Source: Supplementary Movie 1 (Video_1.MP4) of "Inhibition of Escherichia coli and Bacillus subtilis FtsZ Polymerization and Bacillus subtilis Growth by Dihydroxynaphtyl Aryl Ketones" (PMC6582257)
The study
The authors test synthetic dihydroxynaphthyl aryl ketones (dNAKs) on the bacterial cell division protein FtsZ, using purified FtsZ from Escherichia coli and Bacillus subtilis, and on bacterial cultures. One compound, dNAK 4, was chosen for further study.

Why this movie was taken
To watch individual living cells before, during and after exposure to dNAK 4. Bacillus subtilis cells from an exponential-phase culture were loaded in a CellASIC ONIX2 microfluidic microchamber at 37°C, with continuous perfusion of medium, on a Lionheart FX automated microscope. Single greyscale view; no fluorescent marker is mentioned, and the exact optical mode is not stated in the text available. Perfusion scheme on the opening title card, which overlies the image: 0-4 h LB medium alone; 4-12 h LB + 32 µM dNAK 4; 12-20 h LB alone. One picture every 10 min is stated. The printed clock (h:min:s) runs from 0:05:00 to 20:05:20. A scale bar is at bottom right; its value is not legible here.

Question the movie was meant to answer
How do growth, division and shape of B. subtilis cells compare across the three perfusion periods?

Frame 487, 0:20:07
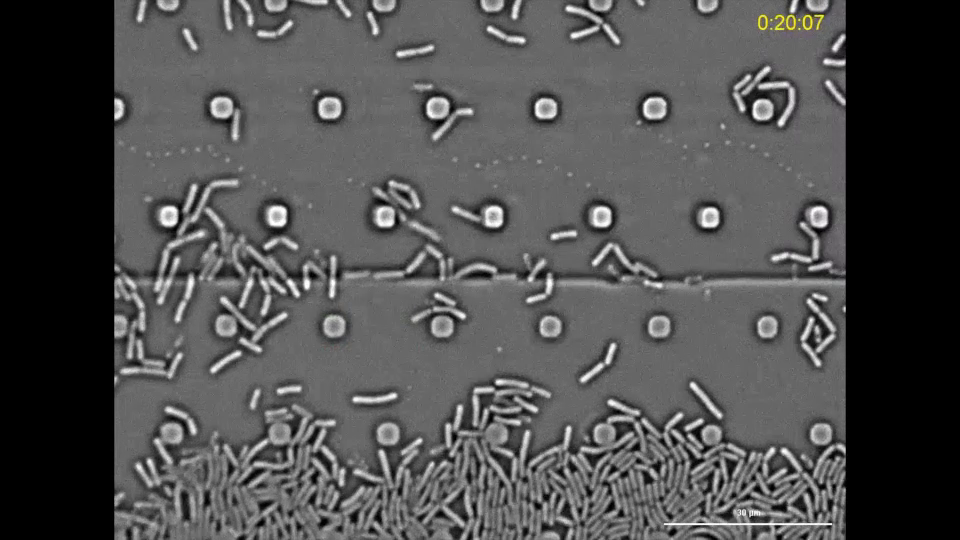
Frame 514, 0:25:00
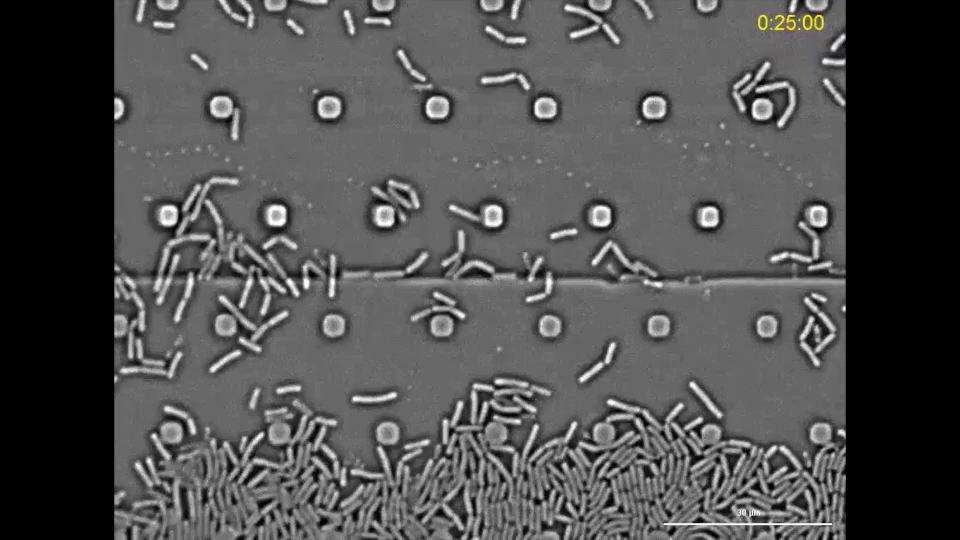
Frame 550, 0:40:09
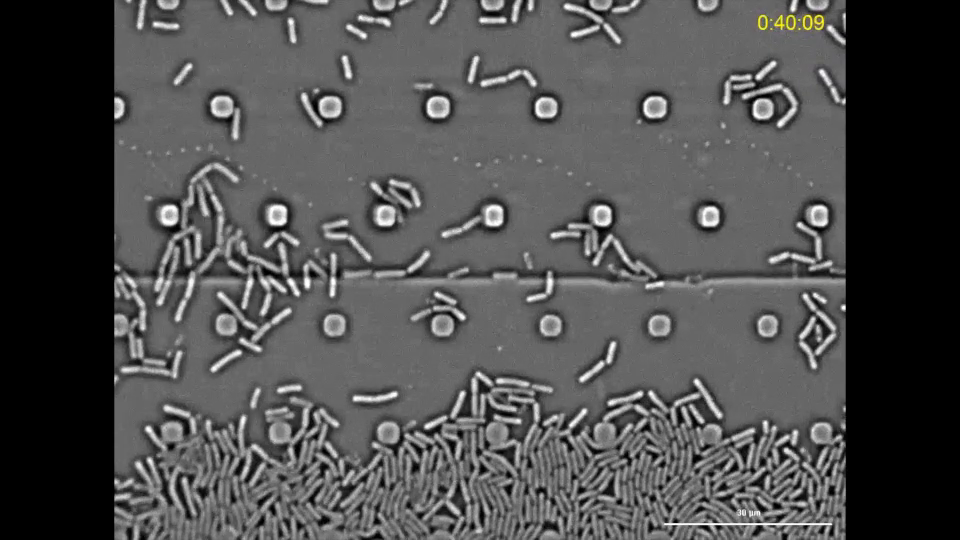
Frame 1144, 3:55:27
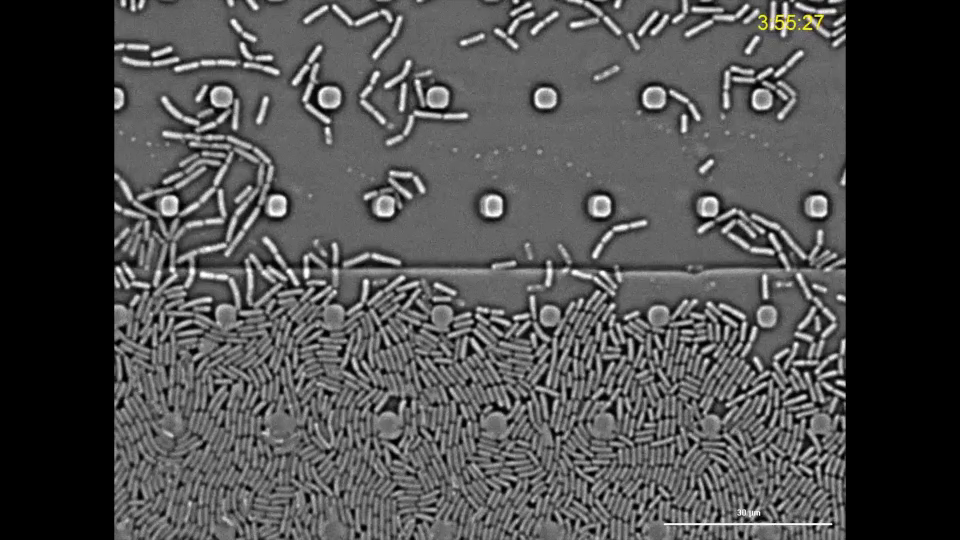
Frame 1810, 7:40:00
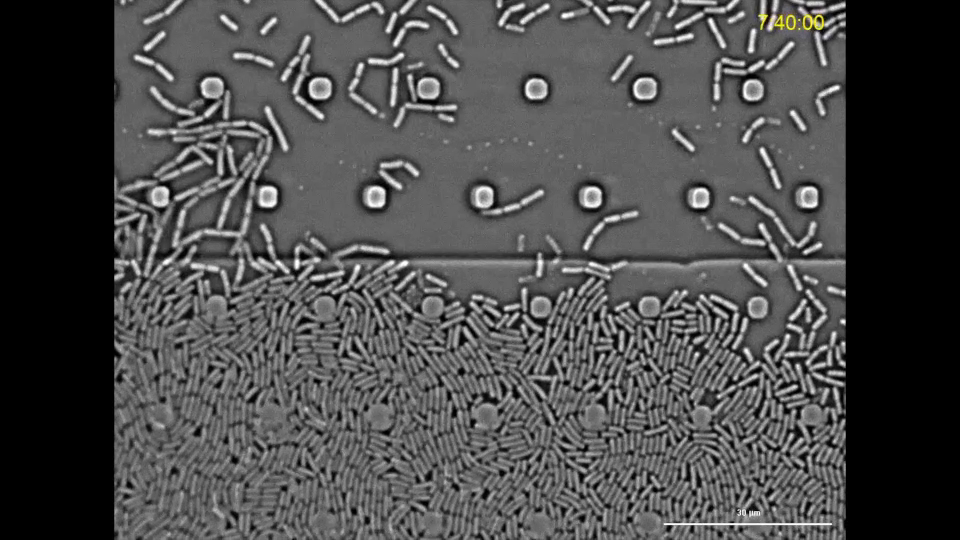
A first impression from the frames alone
The crowded mass halts before the freely perfused cells, the reverse of a simple drug-access order. Seen: the mass front was already down to about 0.6 µm/h before 4:00 and stands still by about 4:30. Isolated rods and chains keep slowing and only plateau by 6:00-7:00. Inference: if the scheduled switch to dNAK 4 caused both arrests, well-perfused cells should stop first and the packed interior last. The observed order suggests two arrests: depletion, oxygen limitation or jamming in the mass, and a slower drug-associated arrest in the free cells. If so, the front of the mass should not be scored as a drug response.

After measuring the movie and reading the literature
Crowded bacteria were already stalling before drug arrived
In 72 of 81 patches of the packed Bacillus subtilis mass, outward movement had more than halved before the drug was switched on, but the final stop (about 3.5 to 5.5 h, depending on position) overlaps with that of the free cells, so its cause cannot be told from this movie.

The tests that would settle this, a drug-free B. subtilis chamber and a tracer for drug arrival, do not exist here. One substitute, extrapolating the mass's pre-switch slowing, came out inconclusive: the sign of the deviation changes with where the fit starts and with the model [35, 36]. The cause of the final stop is therefore not shown.

What is seen is a large slowing before the drug. Upward speed more than halved between 1.75-2.75 h and 3.5-4 h in 72 of 81 windows of the packed mass; three did not slow [36]. The mean fell from 3.65 to 0.67 µm/h [12]. Elongation of free cells showed no clear decline over the same period [16]. The scheduled drug cannot explain this early part, unless the printed clock or the valves were wrong. But movement is not growth: a patch moves when cells below or outside the view push it, and the local growth measure was too noisy to help [16].

The claimed order is too simple. The mass did not stand still by 4:30; its mean speed reached zero only from 5.5 h [12]. The right front reached the noise floor at 4.2 h, the other three at about 5.2 h, the left free cluster at 5.7 h and top free cells at 5.0 h [19]. In a 154-window grid, 43% stopped before 4.0 h and 40% only after 4.5 h, right before left, with little depth trend [25]. Free-cell growth after 5.5 h is within measurement drift, although one bin at 6-6.5 h is positive [16]. Only the right-hand mass clearly leads.

The E. coli movie is the nearest comparator, being drug-insensitive under the same schedule, though not drug-free. There, 28 of 30 crowded windows were still by 7 h, 9 of them by 4 h, against 0 of 45 loose windows [37]. Crowded before loose thus occurs without an effective drug. Against this, 21 of the 30 settled only after the switch.

After washout free cells resume at about 14.5-16 h [31]. The mass stays at its floor except the leftmost column, which moves at 19-20 h [36]. This suits lasting limitation or damage; it does not choose between them.

The source paper reports complete arrest by the drug without quantifying either phase [9, 24]; Figure 3 shows only bulk cultures [8]. Packed colonies limited by nutrients before drug are known from PMC9093743 [27]. What remains is a caution for this movie: much of the mass's slowing came before the drug, so its front should not be scored as a pure drug response. Nutrient, oxygen, waste and pressure were not tested.

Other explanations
1. Two separate arrests, mass never drug-stopped (first reader): 0.3. For: right front half-stopped by 3.56 h and at noise by 4.23 h [19]; E. coli order [37]; after washout free cells resume at about 14.5-16 h [31] while nearly all the mass stays at floor to 20 h [36]. Against: left mass (5.2 h) and left free cluster (5.7 h) stop close together [19]; the leftmost mass column moves again at 19-20 h (0.62, then 1.51 µm/h against a floor of 0.24) [36].

2. Medium or drug arriving early or from the right: 0.15. For: right-before-left stopping in the mass [25]. Against: slowing begins by about 2 h [12]; free-cell left-right difference at 3-4 h not significant once repeats are collapsed (0.156 vs 0.059/h, p=0.19); no clear side order in recovery [31]. Flow direction not stated in the passages read.

3. Jamming or a barrier alone: 0.1. Against: space remained ahead of much of the front [11, 18]. Loss of push, or escape of cells over the step, could still lower speed; not tested.

4. Drift, focus or clock artefact for the early slowing: <0.05. Pillar-registered; the same measure reads several µm/h earlier and near zero after arrest [12]. The clock of the drug valve cannot be checked.

5. Apparent 'mass first' order produced by comparing front displacement with free-cell jostling and length: 0.5 as a contributor.

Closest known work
Nearest opened: PMC9093743 (passages). E. coli packed in microfluidic traps; PIV; without drug, nutrient depletion (or waste) makes dormant regions. Same: a packed mass limited before any drug. Differs: depth gradient at steady state, tetracycline with resistance; here a time course, B. subtilis, lateral order.
PMC13059767 (passages): P. aeruginosa in slow flow deplete nutrients, make growth gradients, and stop at high density. Differs: carbon-limited medium.
PMC12919227 (passages): theory of colony fronts slowed by depletion; no drug.
PMC6613138 (abstract opening only): B. subtilis biofilm expansion stops through pulcherriminic acid; colony biofilms.
PMC7998646 (abstract opening only): microscopic inoculum effect.
PMC6582257, the source, was the only dNAK 4-FtsZ paper in that search [34].
Left as new: only that this particular 'drug arrest' movie contains a large pre-drug slowing of the packed mass.

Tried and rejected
Extrapolating pre-switch decay to detect a drug effect [35]: withdrawn, the answer changes with fit start and model [36]. Automatic front position by texture: merged mass with cells on the step, saturated [17]. Velocity divergence as local growth: near noise [16]. Elongation of static free cells: shows growth at 1-5 h but misses regrowth at 17-20 h because growers move [14]; turnover used for recovery instead [31]. Free-cell left-right difference: looked clear per object (0.16 vs 0.053/h [25]), lost after collapsing repeats (p=0.19 [31]). Right-to-left recovery: no clear order [31]. First E. coli PIV gave noisy integer-pixel speeds [26]; replaced by in-place matching with counts [37]. 'Mass never moves after washout': narrowed, leftmost column moves at 19-20 h [36].

